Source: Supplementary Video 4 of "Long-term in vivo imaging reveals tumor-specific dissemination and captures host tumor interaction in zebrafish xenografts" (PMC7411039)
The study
The authors inject human cancer cells into the blood circulation of transparent zebrafish embryos about two days old, through the duct of Cuvier, and follow the cells in the living host by light-sheet microscopy (SPIM).

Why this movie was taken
It is a high-magnification time-lapse of the tail region of an embryo injected with the metastatic human breast cancer line MDA-MB231. Tumor cells are shown in green and the embryo's blood vessels, marked by a kdrl reporter, in magenta. These may be display colours: the paper uses both DiI-labelled and GFP-expressing tumor cells, and does not say which are in this file. It is one panel, apparently a 3D rendering whose viewing angle may change. A white arrowhead appears in some frames. The paper gives 14× magnification for tail imaging and, for its SPIM movies generally, one image every 10 min for up to about 30 h. No clock or scale bar is visible in the frames supplied.

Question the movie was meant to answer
Do tumor cells stay inside the tail vessels or leave them, and do their shape and position change over time?

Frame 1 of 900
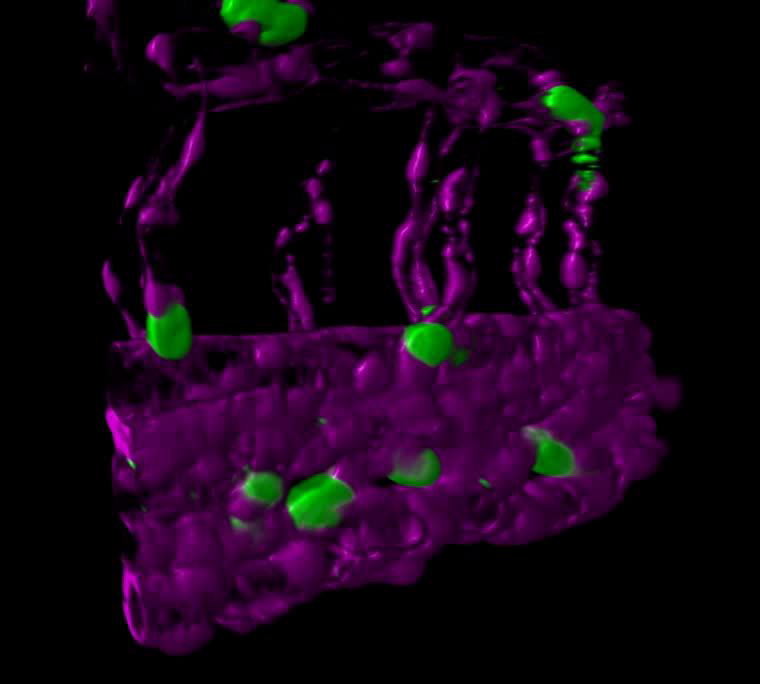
The embryo's tail circulation has caught circulating human breast cancer cells, and they now sit at several levels of its vessel tree. In a zebrafish this age, the caudal artery carries blood tailward, and the caudal vein and its honeycomb plexus return it. Thin intersegmental vessels climb between the somites to the paired dorsal longitudinal vessels. The kdrl reporter marks the endothelium of all these parts: the thick ventral mass is the artery and venous plexus, with an open lumen at its cut end, and the slender columns are intersegmental vessels. Their beaded gaps probably reflect weak signal in the rendering, not broken vessels.

MDA-MB231 cells are generally wider than these capillaries, so flow can wedge them where the lumen narrows. That fits the two compact cells at the bases of intersegmental vessels, and the cell near the dorsal vessel that bends and tapers down along an intersegmental vessel, as if moulded by it. Other rounded cells lie in the plexus region, some partly covered by endothelium, where slow flow and adhesion may also hold them.

A surface view cannot prove whether each cell is inside or outside the wall. The movie will test whether they stay lodged, crawl along the lumen, or cross the endothelium.

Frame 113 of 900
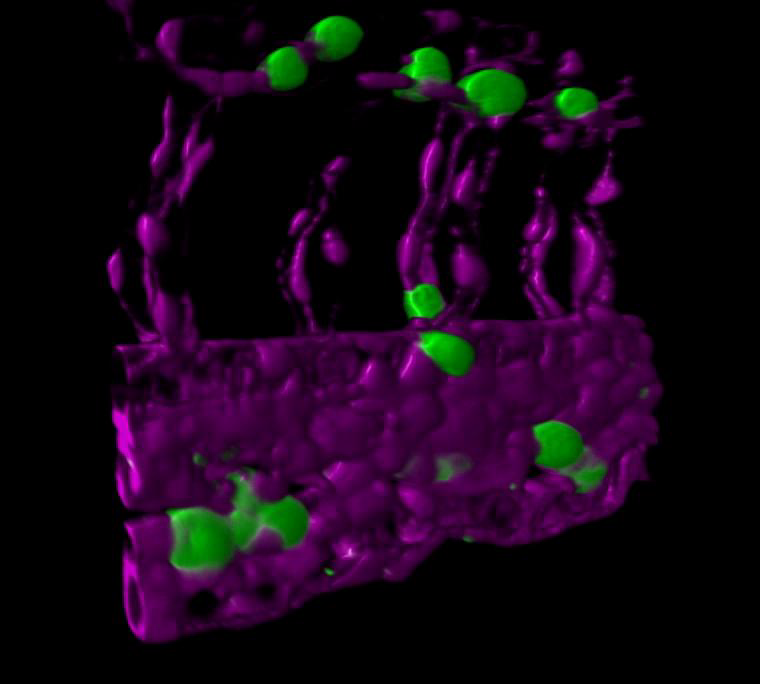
The tail is still receiving tumor cells from the blood, and some sites hold them much more firmly than others. At the base of the intersegmental vessel nearest the cut end, a cell disappears, reappears and disappears again, probably as successive cells lodge briefly. A streak of tumor signal along the artery beside it fits a cell carried by flow during a scan. The banded tail I read earlier as a cell moulded to its vessel may likewise be motion during scanning.

At the central intersegmental vessel, the lower cell holds throughout. A second compact cell lodges just above it, is gone in the next recorded image while tumor signal shows higher up the same vessel, and then the site is filled again and stays filled. Either the first cell moved on and another replaced it, or one cell moved up and back. The dorsal vessel has gained cells too: a cell there extends a process along the vessel, then a row of three occupies that stretch. In the plexus, a small round cell breaks into patchy signal, and a large new cell settles near the cut end. Irregular tumor signal now bridges it to its neighbour, perhaps as protrusions or the remains of that small cell. Most cells still follow the vessel paths, so escape is not shown.

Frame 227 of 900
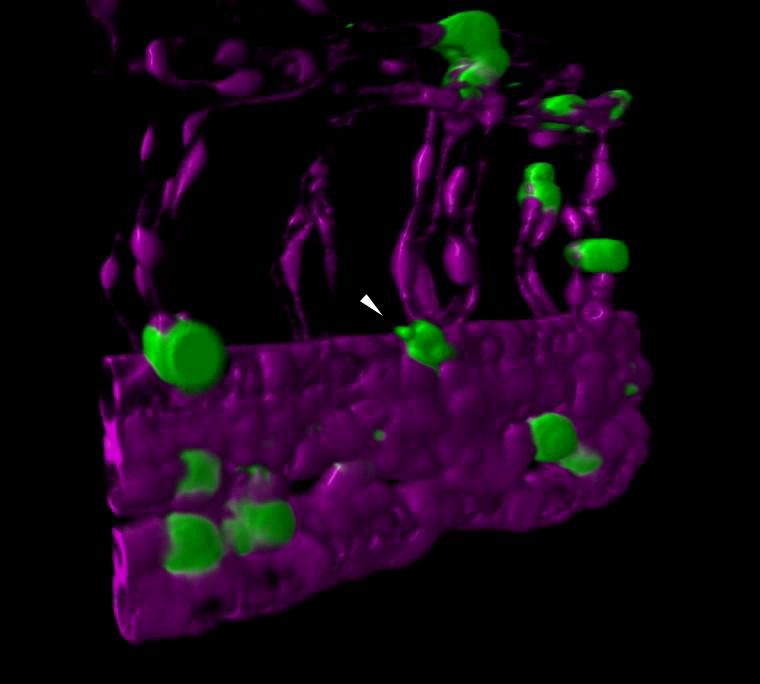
The cell at the base of the central intersegmental vessel has switched from a smooth, lodged body to an active one, pushing out short protrusions while its body stays anchored. They appear within two recorded images of the cell above it vanishing, and persist under the arrowhead. Probably actin-driven, they could probe the endothelium or begin a crossing, but the surface view does not show which side of the wall the body is on.

In the plexus, one cell appears to advance stepwise toward the cut end, stretching on the way. As the tail tapers the other way, this is probably headward, with venous return, so slow crawling and flow-assisted rolling both fit. The bridge between the two neighbours there has broken, while the pair nearer the tail tip holds. The vessel-free gaps of the ventral plexus shrink to less than half their earlier area, as if neighbouring channels widen or merge, though a small change in depth or signal could also close them.

Dorsally, the row breaks up: cells leave or regroup, and one flattens into strands along the vessel. New cells occupy two intersegmental vessels toward the tail tip, and a large one arrives at the base nearest the cut end, again a site of brief lodging.

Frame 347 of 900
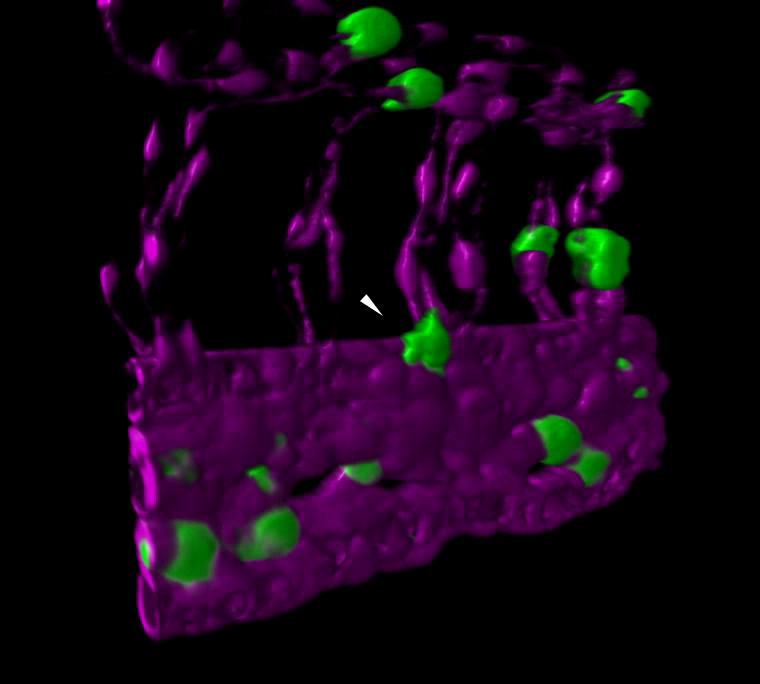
The arrowed cell keeps remodelling without leaving its site. Its protrusions extend and retract in changing directions, and by now one reaches up into the base of the intersegmental vessel. Repeated extension from a fixed body fits actin-driven probing by an adherent cell better than passive shaping by flow. It may be feeling for a path along the lumen or through the wall; neither is shown.

The plexus cell that was advancing headward probably enters the open vessel at the cut end: it leaves the side view as tumor signal fills that lumen, enclosed by a kdrl-positive ring, and the signal then shrinks and clears. That is good evidence for a cell inside a vessel, moving on with venous return.

Toward the tail tip, the two intersegmental cells settle early and then hold. One drops partway down its vessel, and kdrl-positive endothelium finally covers its lower half: the cell may be sinking deeper into the tube, or endothelium may be wrapping it. The other becomes a broad block, perhaps by gaining a second cell.

The base nearest the cut end loses its large cell, briefly holds a smaller one, then empties again. A dorsal cell lodges stably while neighbours come and go. In the plexus, tumor signal persists at the edge of a vessel-free gap, a possible exit site, but depth is uncertain.

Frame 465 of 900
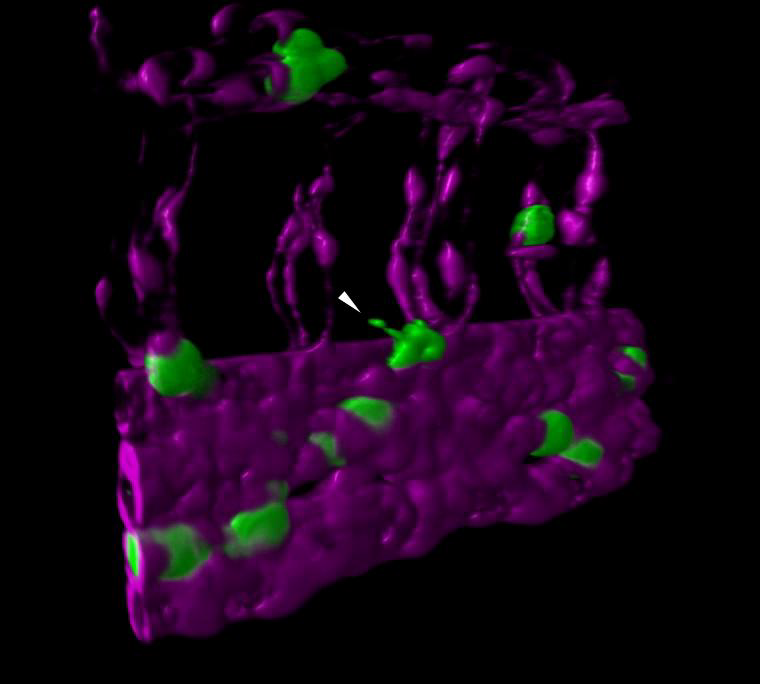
The arrowed cell now extends its longest protrusion, a thin process about two-thirds of a cell diameter long with a swollen tip, reaching headward from the vessel base into space without kdrl signal. Its body stays anchored. This is the best sign so far of probing beyond the endothelium, perhaps an early step of extravasation, though a dim or unlabelled vessel could hide around the tip. A large cell slid down the neighbouring intersegmental vessel over four recorded images and merged with the arrowed cell's outline. As it vanished, a new cell surfaced in the plexus just below and stayed, so the sliding cell probably drained into the plexus. About half of trunk intersegmental vessels are veins (PMC6737902). The arrowed cell rounded up before protruding again.

Toward the tail tip, the broad block separates into two stacked bodies that leave downward in turn, also suggesting venous-type flow. Next to them, a kdrl-positive ring girdles the other cell, which ends up above it, so my idea that this cell was sinking deeper looks wrong.

The base nearest the cut end gains a cell early and holds it. Dorsally, two cells give way to one lobed cluster, with a kdrl-positive band finally crossing its headward lobe. The signal at the plexus gap disappears as a crescent appears just headward and dorsal to it, so that cell probably moved on, weakening the gap as an exit site.

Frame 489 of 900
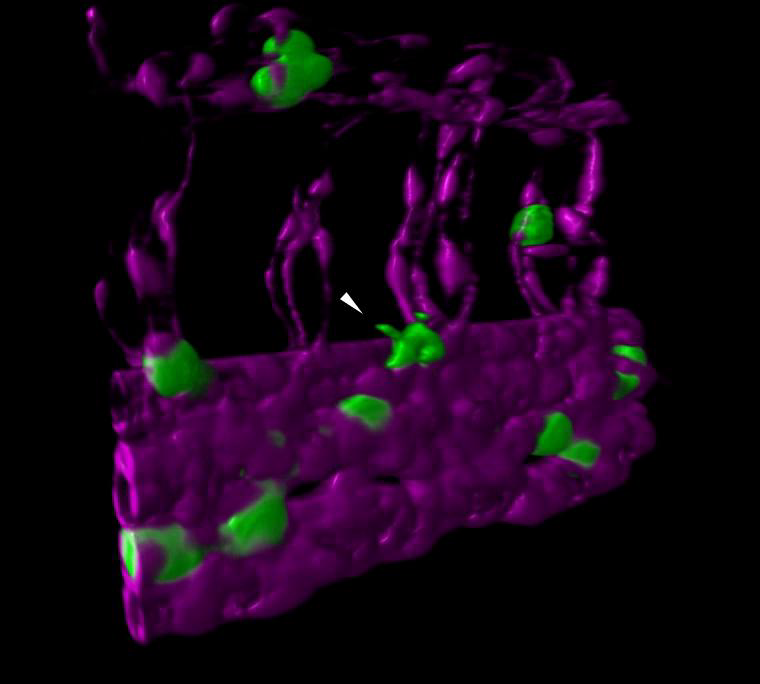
The arrowed cell is still probing from its anchored position and has not committed to leaving. Its headward process shortens by about a third, thickens and loses its swollen tip, while a second small projection grows brighter at the foot of the intersegmental vessel. The shape held through the interval and changed in a single imaging step. Partial retraction on one side with extension on another fits actin-driven exploration. The process is shortened rather than lost, so this step cannot tell a passing probe from the start of a slow crossing.

Dorsally, the lobed cluster shifts headward along its vessel and shows an extra rounded lobe, with kdrl signal across part of it. Rearrangement of several loosely packed cells or an added cell would both fit. In the plexus, a small tumor patch below the arrowed cell shrinks to faint traces, so that cell probably moved deeper or washed on. Its larger neighbours stay lodged, and the one near the cut end stretches headward to meet tumor signal in the opened lumen.

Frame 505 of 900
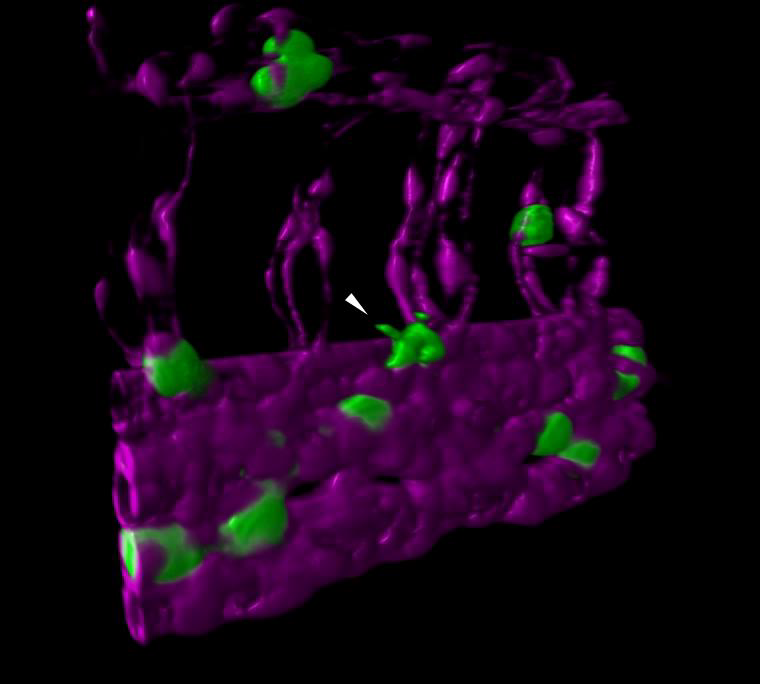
The tumor cells and vessels do not visibly change over this interval. The arrowed cell keeps the same short headward process and anchored body, and the dorsal cluster, the plexus cells and even the faint tumor traces keep identical outlines. Only the arrowhead moves, closer to the process tip. Such exact identity, in a tail where cells otherwise shift between imaging steps, means one recorded time point is being held on screen. It therefore says nothing about how long the process persists or how firmly the cells are attached.

The small projection at the foot of the intersegmental vessel looks separate from the cell body. It could be the tip of a process whose stalk is hidden by endothelium or too thin to render, or a shed fragment.

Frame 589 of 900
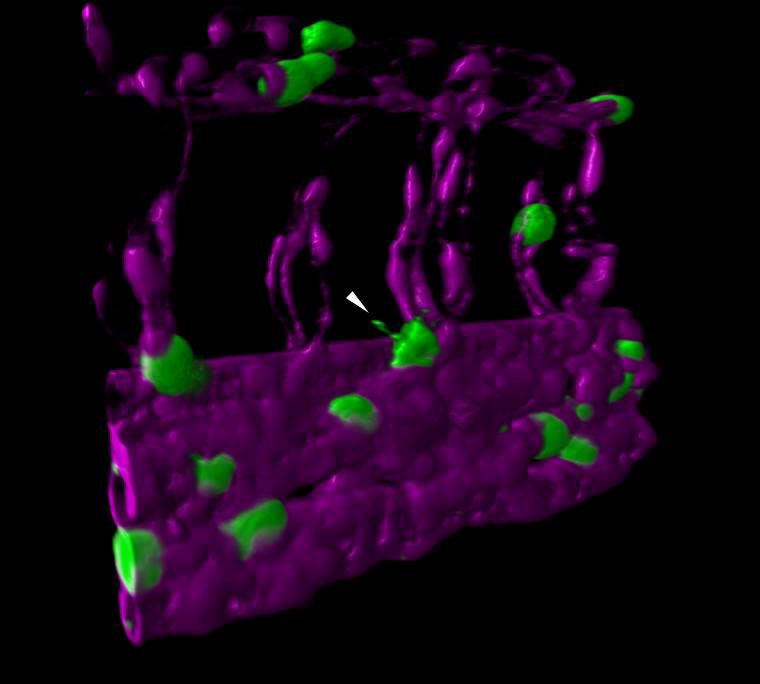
The arrowed cell keeps its headward process through four more recorded images, at nearly constant length, so it is a sustained probe rather than a passing one. The process thins, breaks into beads and lengthens again, while the body rounds up and then sends a broad extension into the base of the intersegmental vessel. That extension shrinks to remnants by the next image. The cell is thus probably sustaining one protrusion while testing another route, consistent with local actin remodelling. The beads could be a stalk too thin to render or shed fragments. The body stays anchored, so crossing is still not shown.

Dorsally, the cluster separates into two elongated bodies, supporting several loosely packed cells. The kdrl-positive band resolves into a ring around one end of the lower body, suggesting it lies within the lumen. Another cell lodges farther tailward.

In the plexus, a cell appears early headward of the faint traces and stays, either newly arrived, moved along or risen from deeper. The cell near the cut end moves headward by about its own width, first wrapping around a kdrl-positive core and then compacting against the opened vessel. Patches in the ventral plexus appear in one image only, probably cells or debris in flow.

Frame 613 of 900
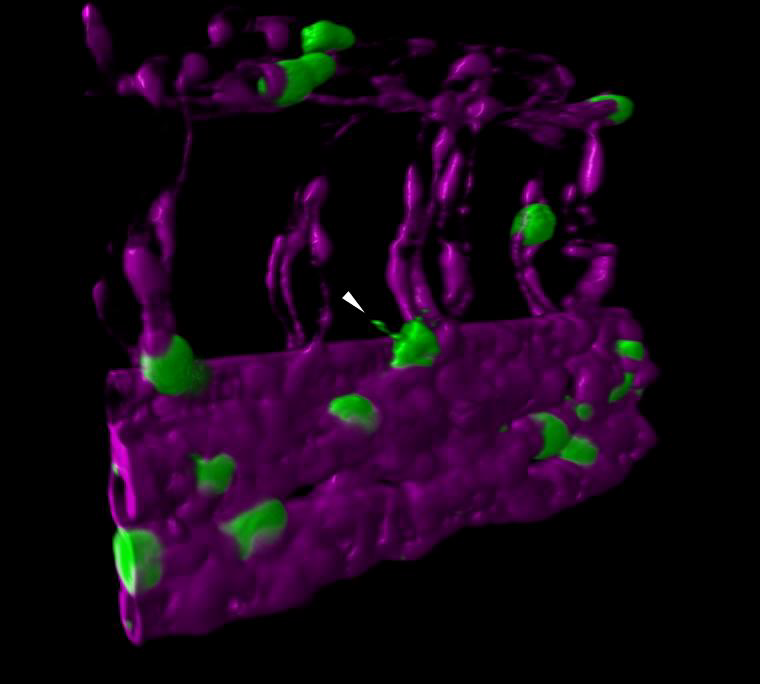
The tumor cells and vessels show no visible change over this interval. The arrowed cell keeps the same anchored body, the same beaded headward process and the same remnants at the foot of the intersegmental vessel. The dorsal bodies, the intersegmental cell toward the tail tip and the plexus cells also keep identical outlines, and only the arrowhead shifts slightly. As in the earlier still stretch, one recorded time point is probably being held on screen, so this stillness says nothing new about how long the process lasts or how firmly any cell adheres.

The held view does show the beads lying in line from the cell body outward. That fits a continuous process with a stalk too thin to render somewhat better than scattered shed fragments, though it cannot exclude them. The body remains at the vessel base, so crossing of the endothelium is still not shown.

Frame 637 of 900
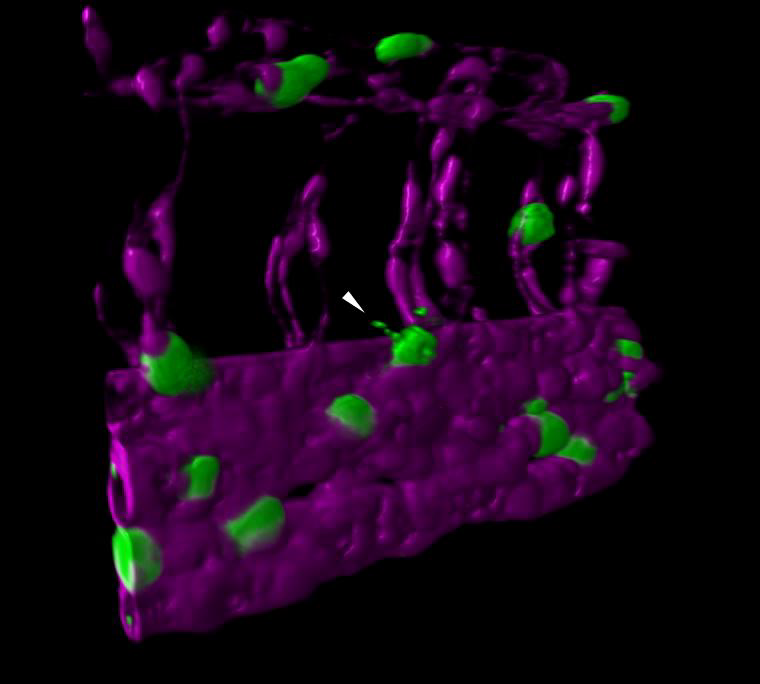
The arrowed cell stays anchored while its two probing sites behave differently. The headward process remains a line of beads even as the body becomes rounder and smoother, so one thin, persistent process still fits better than loose fragments. At the foot of the intersegmental vessel, the faint remnants give way to a brighter, compact patch separate from the body. This could be renewed extension through a stalk hidden by endothelium, or a detached fragment, so that route was not necessarily abandoned. Crossing is still not shown.

Dorsally, the two bodies part: the kdrl-ringed one holds, while the other flattens and lies farther tailward along the vessel. This supports separate cells with unequal attachment, although one cell could have been replaced by another.

In the plexus, a cell near the cut end shifts slightly headward and loses its projection. Toward the tail tip, a lobe joins the lodged pair as a small nearby body vanishes, possibly the same cell or fragment moving. All of this happens in one early step; the stillness afterward is probably a held time point.

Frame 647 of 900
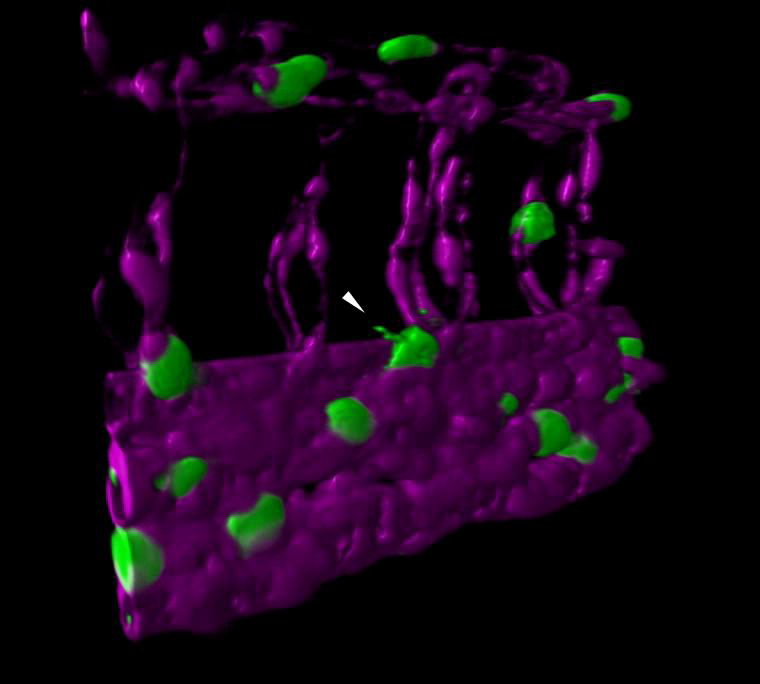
The arrowed cell is reshaping its probes while its body stays anchored at the vessel base. Its headward process thickens where it leaves the body, and the beads almost join into one strand. This supports a persistent process with a thin stalk over shed fragments. The body becomes more angular, while the patch at the foot of the intersegmental vessel shrinks to traces beside kdrl signal. That may be partial retraction or a shift beneath endothelium; crossing is still not shown.

In the plexus, the cell near the cut end moves farther headward and rounds into an oval with a small lobe at its leading side, consistent with slow crawling or a flow-assisted shift. Toward the tail tip, the lobe leaves the lodged pair and a small body reappears headward of it, so it was probably a loosely held fragment or small cell. The cell at the intersegmental base nearest the cut end loses its diffuse tailward edge but stays lodged, and the dorsal cells hold.

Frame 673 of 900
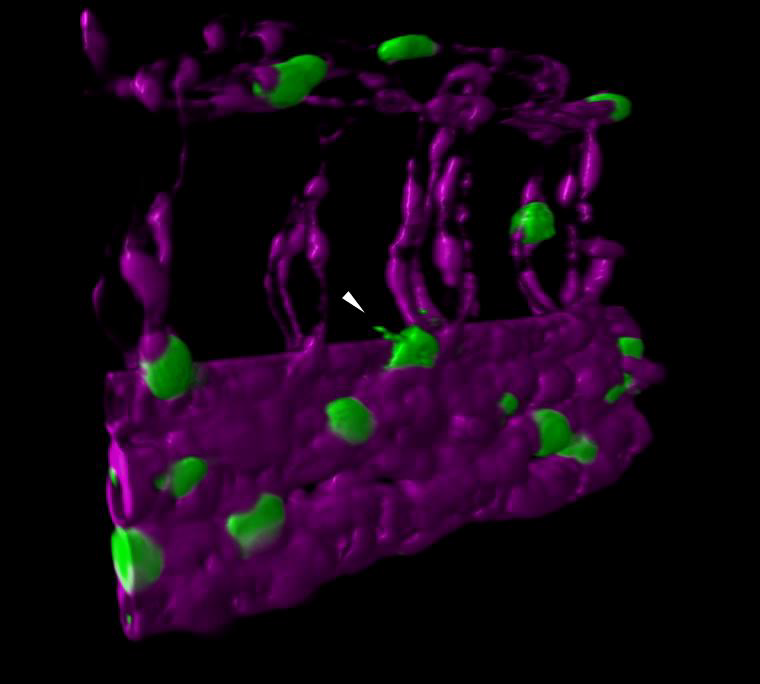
The tumor cells and vessels show no visible change over this interval. The arrowed cell keeps its angular, anchored body, its nearly continuous headward process and the traces at the foot of the intersegmental vessel, while the dorsal and plexus cells keep identical outlines. As in the earlier still stretches, one recorded time point is probably being held on screen, so the stillness is not evidence of firm adhesion or of a long-lived process.

The held view does help with position. Several plexus cells have one sharp side and another that fades gradually into kdrl signal, so they probably sit partly beneath endothelium rather than on the outside of the vessel. The cell at the intersegmental base nearest the cut end is likewise capped by a kdrl-positive bulge, which fits lodging at the vessel's mouth, although overlap in depth could look the same. Crossing by the arrowed cell is still not shown.

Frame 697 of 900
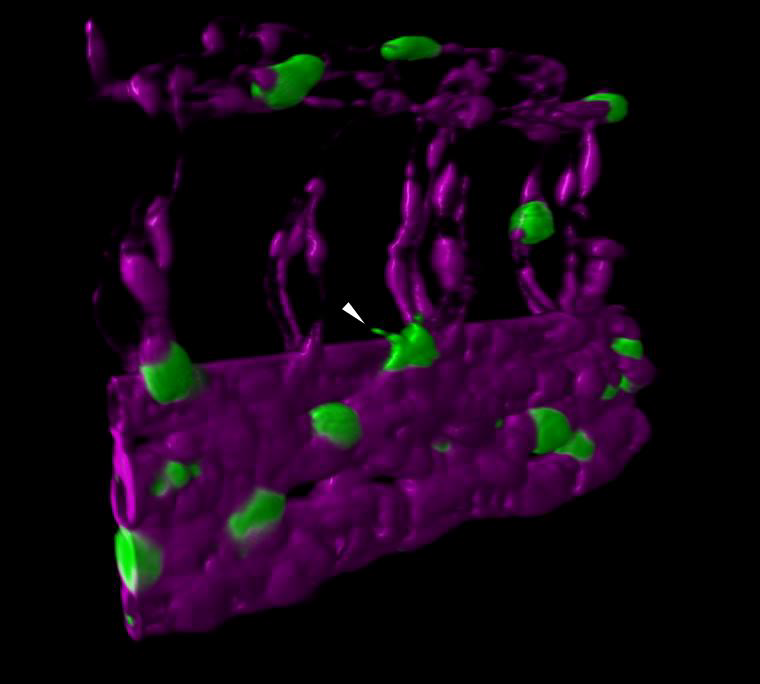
The arrowed cell remains anchored and keeps probing at both sites. Its body becomes more angular and rises toward the foot of the intersegmental vessel, where a small knob now nearly joins it, so the earlier traces there were more likely part of a process than a detached fragment. The headward process stays thin, with a nearly separate tip. Actin-driven remodelling around a fixed attachment fits, but crossing is still not shown.

In the plexus, the cell headward of the arrowed cell shifts farther headward and broadens. Near the cut end, the oval cell is reduced to a smaller body with a lobe at each end. It may be sinking beneath endothelium, blebbing or breaking up. The small round body headward of the lodged pair dwindles to a trace, so it was loosely held or moved deeper.

Vessel-free gaps in the plexus look wider, but thin intersegmental segments also fade, so weaker kdrl signal could explain this. These changes come in one early step, followed by a probable hold.

